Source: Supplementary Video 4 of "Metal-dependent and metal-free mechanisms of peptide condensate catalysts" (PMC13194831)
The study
The authors mix short, oppositely charged synthetic peptides, some carrying histidine, that form condensates (dense droplets) by phase separation in buffer. They test how the condensates' physical properties relate to their ability to speed up ester hydrolysis, with or without zinc ions. There are no cells.

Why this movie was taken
It is part of the physical characterisation of the zinc-free condensates. The sample is R2H (positively charged, two histidines) mixed with E (negatively charged, no histidine), 3 mM each, in 10 mM Tris-HCl, pH 7.5, with 2.8% acetonitrile and no zinc. It was prepared in a Pluronic F-127-coated well and imaged almost immediately on a laser scanning confocal microscope (40x objective). Single greyscale panel, which looks like transmitted light; no fluorescent marker is stated for this movie. Fixed red arrows are drawn on the frames; the paper does not say what they mark. Scale bar 5 µm. 24 frames; the real interval is not stated and no clock is printed.

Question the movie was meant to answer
How do these condensates behave over time, and what does that say about their material state?

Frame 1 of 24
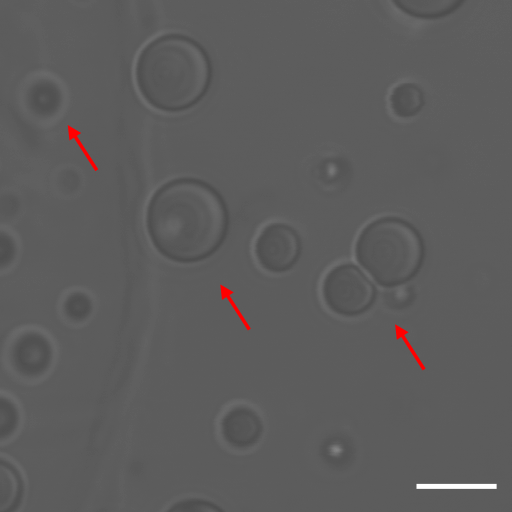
These droplets are a peptide-rich liquid-like phase that has separated from dilute buffer. Positively charged R2H and negatively charged E most likely attract one another through many weak, reversible contacts, and release of small ions typically helps drive such demixing. Histidine side chains are mostly uncharged at pH 7.5, so they can act as the catalytic groups in ester hydrolysis while arginine-like positive charge probably does most of the binding to E. No zinc is present to cross-link the histidines.

The movie tests material state: if the peptides can rearrange, touching droplets should merge and round up under interfacial tension, whereas a gel or solid would stick and keep its shape.

At this point the sample is a dispersed population, with contrast coming from the dense phase's higher refractive index. Isolated droplets have smooth, circular outlines up to about 5 µm across, as expected when interfacial tension sets shape. Blurred ones lie at other heights, so they may still be suspended. Two droplets of roughly 3 and 4 µm press together along a flattened boundary, with a smaller one beside them. They have not merged; a thin film of buffer may still separate them, or they may overlap in depth. Roundness alone does not prove fluidity; fusion and relaxation would.

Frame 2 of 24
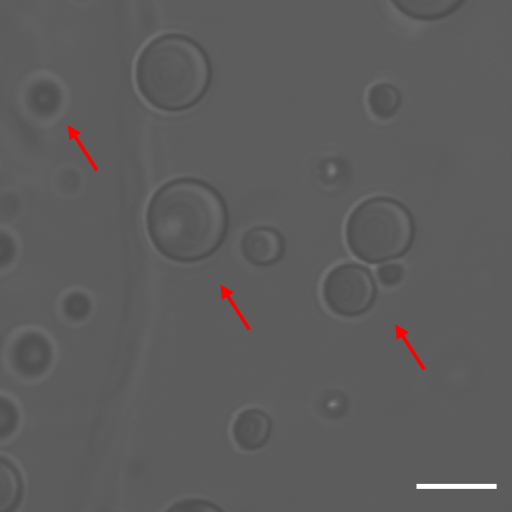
The droplets are diffusing and rearranging, but no pair has fused. The roughly 4 µm droplet has shifted about 1.4 µm around its 3 µm neighbour, which stayed in place, and the flat boundary between them has shrunk to a near-point contact. Both outlines there are round again, so the earlier flattening was either a reversible deformation or partial overlap in depth. Contact without merging, followed by easy sliding, argues against sticky adhesion between these two and fits a remaining buffer film, perhaps helped by charge at the droplet surfaces. The smallest droplet has come into focus, so it changed height, and now touches or nearly touches both.

Several free droplets moved a micrometre or more in different directions, which suggests Brownian motion rather than bulk flow. One of them moved closer to a 5 µm droplet. The largest droplets barely moved, probably because they rest on or are held by the well floor. Fluidity is still untested.

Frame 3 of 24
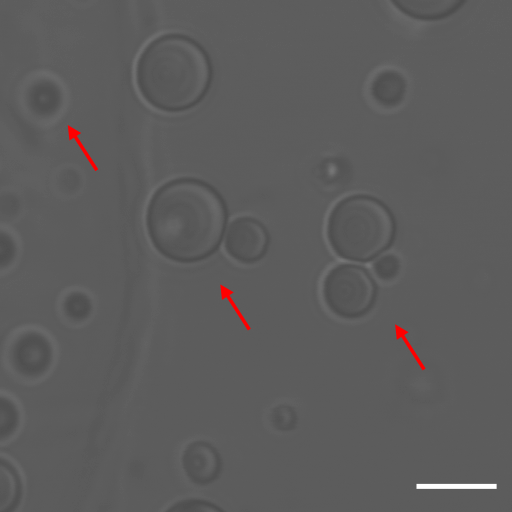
The 2.5 µm droplet has now drifted about 1 µm and met the 5 µm droplet, starting a second fusion test. Both keep separate outlines along the contact and no neck has opened, so a buffer film probably still has to drain, or the two overlap slightly in depth.

In the cluster, the 4 µm droplet has slid about 1.2 µm back over its stationary 3 µm neighbour, while the smallest stays lodged beside the junction. The larger one's edge looks straighter where it faces these two, which may be soft deformation or overlap. Repeated sliding without merging supports the idea of weak adhesion and a delayed fusion step.

Several mobile droplets, including two lower ones that travelled 3–4 µm, moved the same general way. Local flow therefore probably adds to Brownian motion, which my last note favoured alone. One droplet moved differently and changed focus, while the largest stayed put, consistent with being held at the floor. Fluidity remains undecided.

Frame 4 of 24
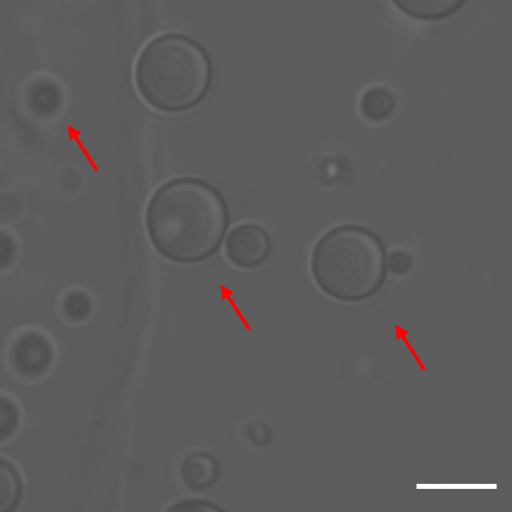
The first pair has fused, and the product has already relaxed to a sphere, so the peptide-rich phase flows like a liquid. The roughly 4.1 and 3.3 µm droplets are replaced by a single round one of about 4.6 µm, close to the 4.7 µm expected if two spheres pooled their volume. The film between them probably ruptured and opened a neck, which interfacial tension then widened while R2H and E exchanged partners. Neck and relaxation both fell between frames. A gel should have kept a dumbbell shape; with the interval unknown, viscosity cannot be estimated.

The slow step therefore seems to be film drainage and rupture, since contact lasted several frames. The merged centre lies about 1 µm nearer the formerly stationary droplet than volume weighting predicts, reflecting either anchoring of that droplet or the local drift also carrying free droplets.

The smallest neighbour still touches the product unfused, and the 2.5 µm droplet has slid slightly along its 5 µm partner without merging.

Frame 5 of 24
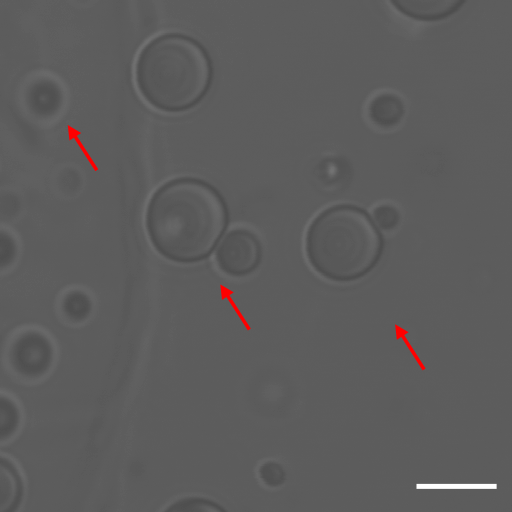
A second coalescence has very probably happened, this time at the edge of the field. The 2.3 µm droplet that had come within a fraction of a micrometre of a large stationary one is gone, and the large droplet's visible cap has widened by roughly a tenth with its crown slightly higher, about what adding that volume to a droplet near 5 µm should give. The outline is already smooth, so the dense phase again flowed and rounded up within one frame interval. The contact itself fell between frames, and most of the droplet lies outside the view.

The earlier fusion product and its small neighbour are travelling as a pair: the 4.6 µm product shifted about 1.2 µm, and the 1.6 µm droplet swung roughly 30° around it at an unchanged centre spacing. The product is therefore not firmly anchored to the coated floor, which weakens the anchoring explanation in my last note. Its edge is straighter where the small droplet presses on it, so a buffer film may be thinning there, though partial overlap in depth would look similar.

The 2.5 µm droplet also slid along its stationary 5 µm partner, and their centres moved about 0.3 µm closer. The boundary between them is flattened but persists, so fusion there still appears limited by film drainage.

Several blurred droplets have stayed still, so they are probably held at another height rather than suspended.

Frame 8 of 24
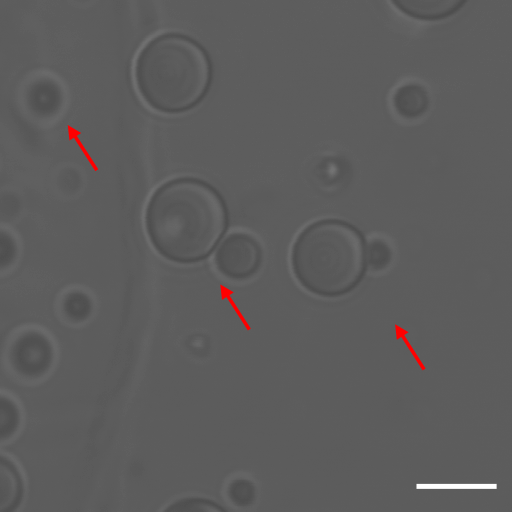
No droplet visibly fused over this interval, so encounter and film rupture, not the flow of the peptide-rich phase, still appear to limit coarsening. The fused droplet kept its round shape and size while drifting about 1.3 µm, and its small neighbour swung nearly another 30° around it. Their centre spacing stayed near 3 µm, so weak attraction may hold the pair together while a lubricating buffer film lets it slide.

The flattened edge I read as possible film thinning now looks more like overlap in depth: it faded when the small droplet sharpened and returned when that droplet blurred.

The droplet beside the large stationary one shifted only about 0.2 µm and stayed separate, so their earlier approach did not continue.

Free droplets reversed direction and moved differently from one another, favouring Brownian motion over the shared flow I suggested. A faint one crossed more than 5 µm, perhaps because small droplets diffuse faster. Droplet sizes held steady, giving no visible sign of Ostwald ripening.

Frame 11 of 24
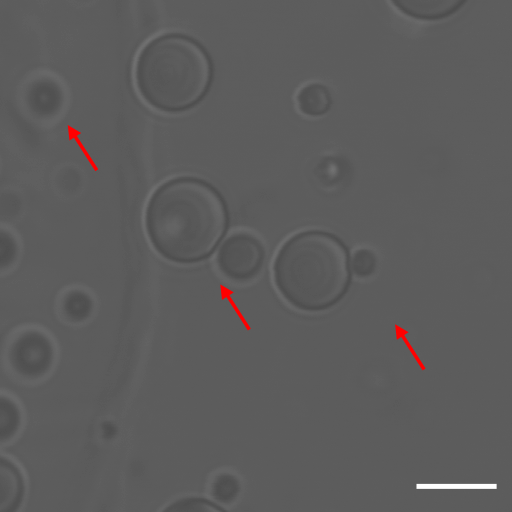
The condensates are still limited by how often contacts turn into fusion: no pair merged. The fused droplet stayed smooth and near its earlier size while drifting about 1.4 µm, backing away at first and then closing its gap to the droplet beside the 5 µm one from roughly 2 to 0.7 µm. A third fusion test may follow.

Its small satellite rocked back and forth by about 15° at a nearly constant 3.1 µm spacing, which suggests a loosely held, lubricated contact rather than a rigid bond. The satellite is fairly sharp now, yet the facing edge is still flattened, so my depth-overlap reading is less secure; deformation remains possible.

The stationary 5 µm droplet and its partner have stayed apart since frame 3, longer than the observed contact of the pair that fused. Film rupture therefore varies between pairs, or these two overlap in depth without a close contact.

A free droplet travelled about 6 µm while changing height. The mobile droplets' paths differed at first but then shifted the same way, so weak flow probably adds to Brownian motion.

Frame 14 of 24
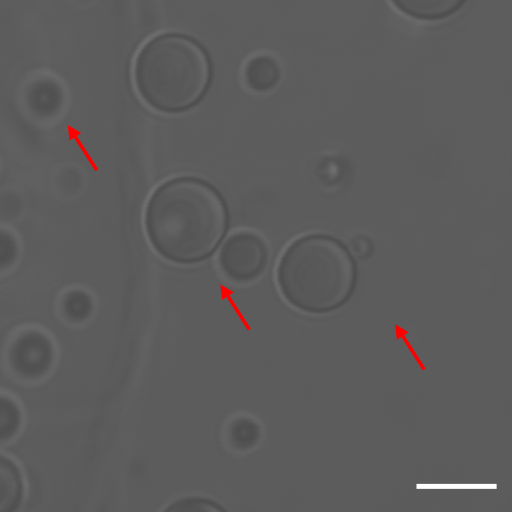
Most encounters between these condensates remain reversible, and none became fusion here. The anticipated third test did not happen: the fused droplet backed away from the droplet beside the 5 µm one, opening the gap to about 1.4 µm before returning to roughly 0.8 µm. Another free droplet, nearly touching a large one at the field's edge, left and travelled about 3.6 µm. Mobile droplets took different directions between frames, so Brownian motion explains most of this without shared flow.

The satellite swung about another 20° around the fused droplet at 3.0–3.3 µm spacing. As it changed height and its outline turned thin and clear, the flattened edge facing it became nearly round. That restores the depth-overlap reading I doubted at frame 11. The persistent flat boundary beside the 5 µm droplet, whose partner is still slightly blurred, may be similar, so its lack of fusion is weak evidence of a stable buffer film.

The fused droplet stays round, consistent with a liquid, but nothing new tests its viscosity.

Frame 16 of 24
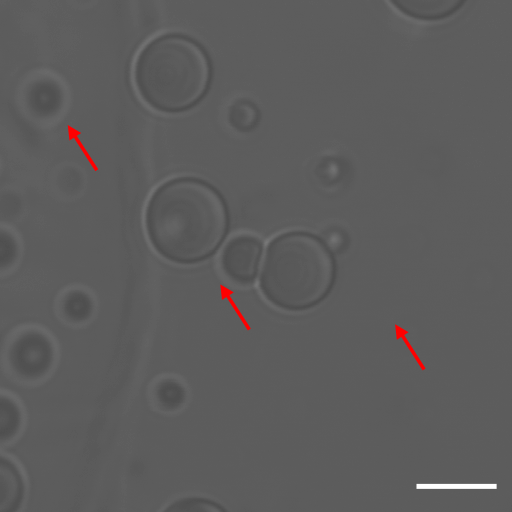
The fused droplet has now met the droplet beside the 5 µm one, so the third fusion test, which I said at frame 14 had not happened, is under way. Their gap closed from about 0.7 µm to contact within one frame, and by the next their centre spacing had fallen from about 4.0 to 3.4 µm, less than their combined radii. They meet along a long straight boundary with bright corners, leaving the smaller one D-shaped. No neck is visible, so a thin buffer film may be draining between soft, mutually flattened surfaces. Overlap in depth could look the same, but both outlines are fairly sharp, which favours real contact somewhat more than in earlier cases.

The middle droplet barely moved despite the approach, suggesting it is held at its position or by the 5 µm droplet. The satellite travelled with the fused droplet at nearly constant spacing, consistent with weak adhesion. Two free droplets moved 3 and 5 µm, so the surrounding population remains mobile.

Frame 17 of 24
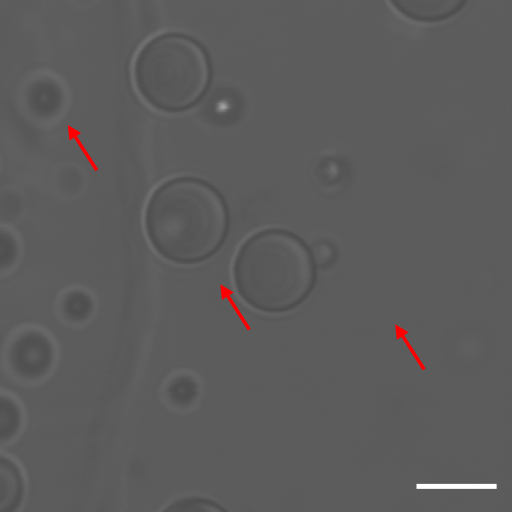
The third test has ended in fusion: the earlier fusion product took in the middle droplet and relaxed to a sphere, all within one frame interval. It widened from about 4.7 to 5.0 µm, matching pooled volumes, while the 5 µm neighbour kept its size. The straight boundary was therefore probably real contact, its buffer film rupturing soon after contact, before interfacial tension rounded the product. This repeat supports a liquid peptide phase, whose zinc-free contacts can rearrange; the unknown interval still hides viscosity.

The middle droplet stayed beside the 5 µm droplet from frame 3 without merging, yet fused with this partner within about two frames. A gap of roughly 1 µm now separates the product from that neighbour, so any adhesion there was weak, or they merely overlapped in depth. The product lies about 0.8 µm nearer the consumed droplet than volume weighting predicts, probably through drift.

The satellite remains unfused, having swung about 20° around the product.

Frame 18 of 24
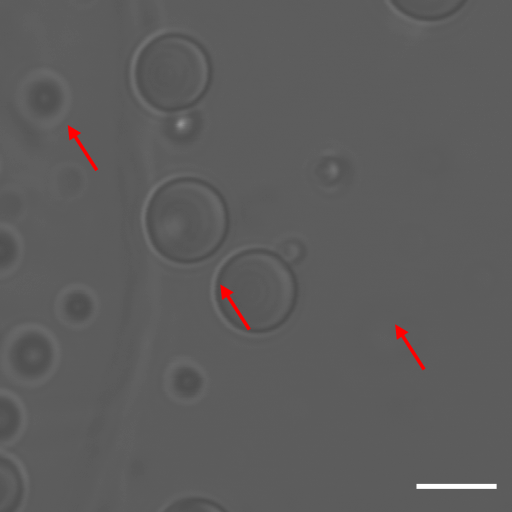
The new fusion product remains mobile: it moved about 1.7 µm in one frame while staying round and about 5 µm wide. It slipped sideways past the similarly sized stationary droplet, keeping a gap of roughly 1 µm, so no new contact formed. The droplet it consumed had looked held in place, but this movement shows the product is not firmly anchored. Any attachment was therefore weak or released at fusion.

The satellite travelled along and swung nearly 30° around the product at about 3.3 µm spacing. That is close to the sum of their radii and slightly more than before the merger, as expected if it rides on the enlarged surface. This favours a weak, lubricated contact in which the buffer film has not ruptured, though partial overlap in depth remains possible.

A small out-of-focus droplet moved about 2.8 µm to another side of a large droplet without merging, while most others stayed put. The uneven motion fits Brownian movement better than shared flow. Without another fusion, this interval adds no estimate of viscosity.

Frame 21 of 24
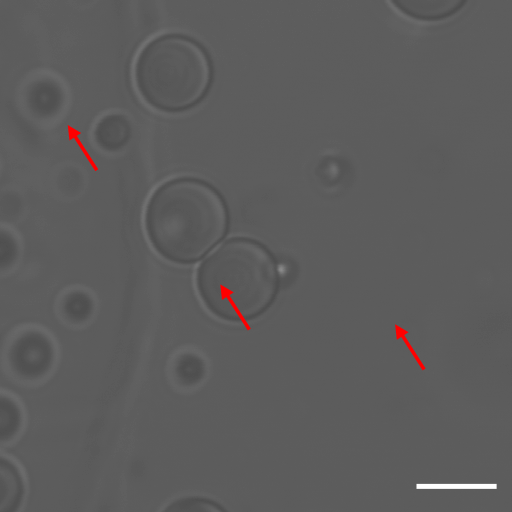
The latest fusion product has started a fourth fusion test, this time with the stationary 5 µm droplet. Their centre spacing fell from about 6.1 to 4.8 µm, reaching the closest value only in the last frame, slightly less than their combined radii. Both outlines stay sharp along a straight boundary about 2 µm long, without a neck, so buffer is probably draining between two flattened liquid surfaces. The same geometry preceded the third fusion, although overlap in depth remains possible. Brownian motion can bring the droplets together, but flattening them this much probably needs attraction as well.

The stationary partner did not move, so it is probably held near the floor. The satellite swung about 35° around the product while changing height, and still has not merged. The small droplet beside the other large one left and came into focus about 4 µm away, so that encounter was reversible. A lower droplet wandered and partly returned, fitting Brownian motion.

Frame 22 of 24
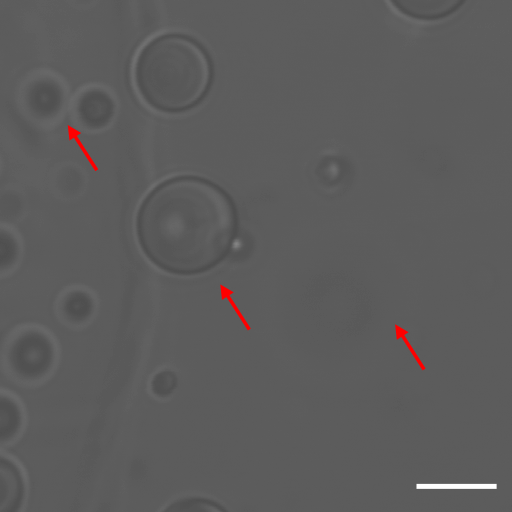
The fourth fusion test has ended in coalescence: the mobile product merged with the stationary 5 µm droplet, and the new droplet is already close to round, with no seam or neck left. It is about 6 µm wide, a little short of the 6.3–6.4 µm expected from pooled volumes, and about 3% out of round. Its far edge still lies within about 0.1 µm of the stationary droplet's old edge while its flanks have widened, so the last stage of relaxation may have been caught here; lines scanned at slightly different moments could add to that shape. Even the largest fusion seen here leaves no arrested dumbbell, so the zinc-free R2H/E phase flows as a liquid, with interfacial tension probably driving relaxation as peptide contacts rearrange.

The stationary droplet was clearly able to fuse, so its long failure to merge with the middle droplet more likely reflected overlap in depth, or a film that happened to last. The product's centre lies only 0.3 µm from the stationary droplet's old centre, about 2 µm off the volume-weighted position, which suggests floor attachment pulled the mobile partner in, although drift could contribute.

The satellite was carried along at the new rim, still unfused and probably at another height.

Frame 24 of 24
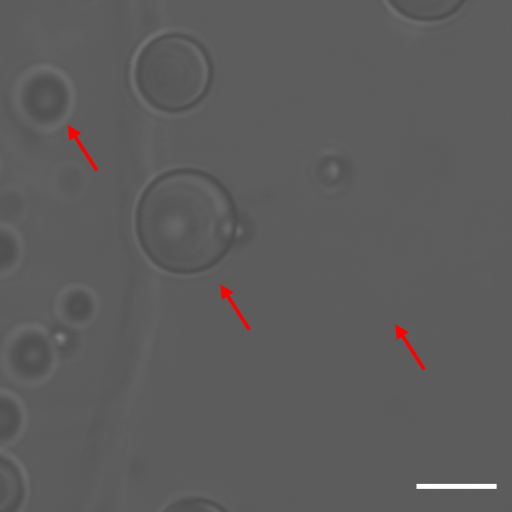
Another coalescence has probably completed, the fifth including the likely one at the field's edge in frame 5, this time between two out-of-focus droplets. The mobile one, about 2.2 µm wide, approached, cutting the centre spacing from about 3.2 to 1.4 µm; with both outlines still visible, they likely overlapped partly in depth. By the last frame a single, nearly round droplet remained, its core roughly 3 µm wide against about 2.2 µm before, near the pooled volume given the blur. It sits at the other droplet's old place, suggesting that one was held there, as in the previous fusion.

The large product finished rounding up in the first frame of this interval and then stopped changing. Its far edge advanced about 0.4 µm while the opposite edge stayed, bringing it to about 6.3 µm, which matches pooled volumes without any unseen material, and its centre settled within 0.1 µm of the stationary droplet's old centre. It is about 4% longer than wide, but along the same direction as the stationary droplet was (about 3%) before fusing rather than along the fusion axis, so this is not an arrested fusion shape; a footprint held at the floor could explain it.

The satellite, now overlapping the rim, remains unfused. Repeated rounding supports liquid zinc-free condensates that coarsen by encounters, but viscosity remains unmeasured.

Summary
Oppositely charged R2H and E peptides form a dense phase in dilute buffer, probably held together by many weak, reversible charge contacts. Small droplets wander mainly by Brownian motion, with steps that are largely independent of one another, plus a weak net drift that carries the mobile ones the same way by about 0.3–1 µm per frame. Several large droplets stay put, probably held at the well floor. In frames 1–3 a pair of roughly 3 and 4 µm droplets touched and slid without merging; by frame 4 they had become one sphere of about 4.6 µm. By frame 5 a 2.3 µm droplet had very probably merged into a large one at the field's edge, whose cap widened and stayed wider. From then through frame 14 encounters were reversible. The first product then met the droplet beside the stationary 5 µm one (frames 15–16), absorbed it by frame 17, pressed against the 5 µm droplet (frame 21) and merged with it in frame 22, settling at about 6.3 µm by frame 23. A blurred pair probably merged by frame 24. Each clear product ended at roughly the pooled volume. Large droplets that did not merge kept their sizes to within a few per cent, so coarsening came from collision and coalescence, with no visible Ostwald ripening. Encounter and buffer-film rupture, rather than internal flow, seemed to limit it.

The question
The movie partly answers it. Over time these zinc-free condensates diffuse, touch, fuse and become round again, which is liquid behaviour. The evidence is three clear fusions, in frames 4, 17 and 22, a very probable one in frame 5 and a probable one in frame 24. Frames 16 and 21 show the contacts just before two of them, and no product froze as a dumbbell. Only the largest showed a last stage of rounding, between frames 22 and 23. For contrast, in the paper's movie of R2H/E2H with 0.67 mM zinc, fused droplets stay visibly lobed for about ten frames, while the paper's histidine-free R/E movie, like this one, shows round products within a frame or so; frame intervals are not stated, so this comparison is only qualitative. What stays open is how fluid the condensates are. If the small free droplets diffuse unhindered in buffer, their steps imply roughly 3–4 s per frame, longer near the floor, so relaxation probably takes seconds or less. That is only a rough bound: viscosity, interfacial tension and any slow elastic behaviour cannot be measured, and in other condensates fusion time is not set by the viscosity-to-tension ratio alone (PMC8514506). This movie also cannot show ageing or a link to catalysis.

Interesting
First, a small satellite stayed beside the same droplet lineage from frame 1 to frame 24, swinging around it through three mergers without fusing. Surface charge or a lubricating film could stabilise it, or it may simply sit at another height. Persistence is certain, true contact is not. Confocal z-stacks of labelled peptide, zeta potential and added salt would test this.

Second, fused droplets settled near the formerly stationary partner (frames 23 and 24), the largest within 0.1 µm of that droplet's old centre. Its 4% elongation follows the same direction as the stationary droplet's 3% before fusion, so it is not a remnant of fusion. This suggests a footprint pinned to the floor despite Pluronic, with moderate confidence; drift could contribute to the position. Side views of contact angle and different coatings would test it.

Third, the delay before fusion varied: one droplet stayed beside the 5 µm neighbour from frame 3 to frame 16, yet fused with another partner within about two frames. Film rupture may be random or depend on geometry, but overlap in depth is a strong alternative, so confidence is low. Fast three-dimensional imaging or optical-tweezer contacts could measure the delays.

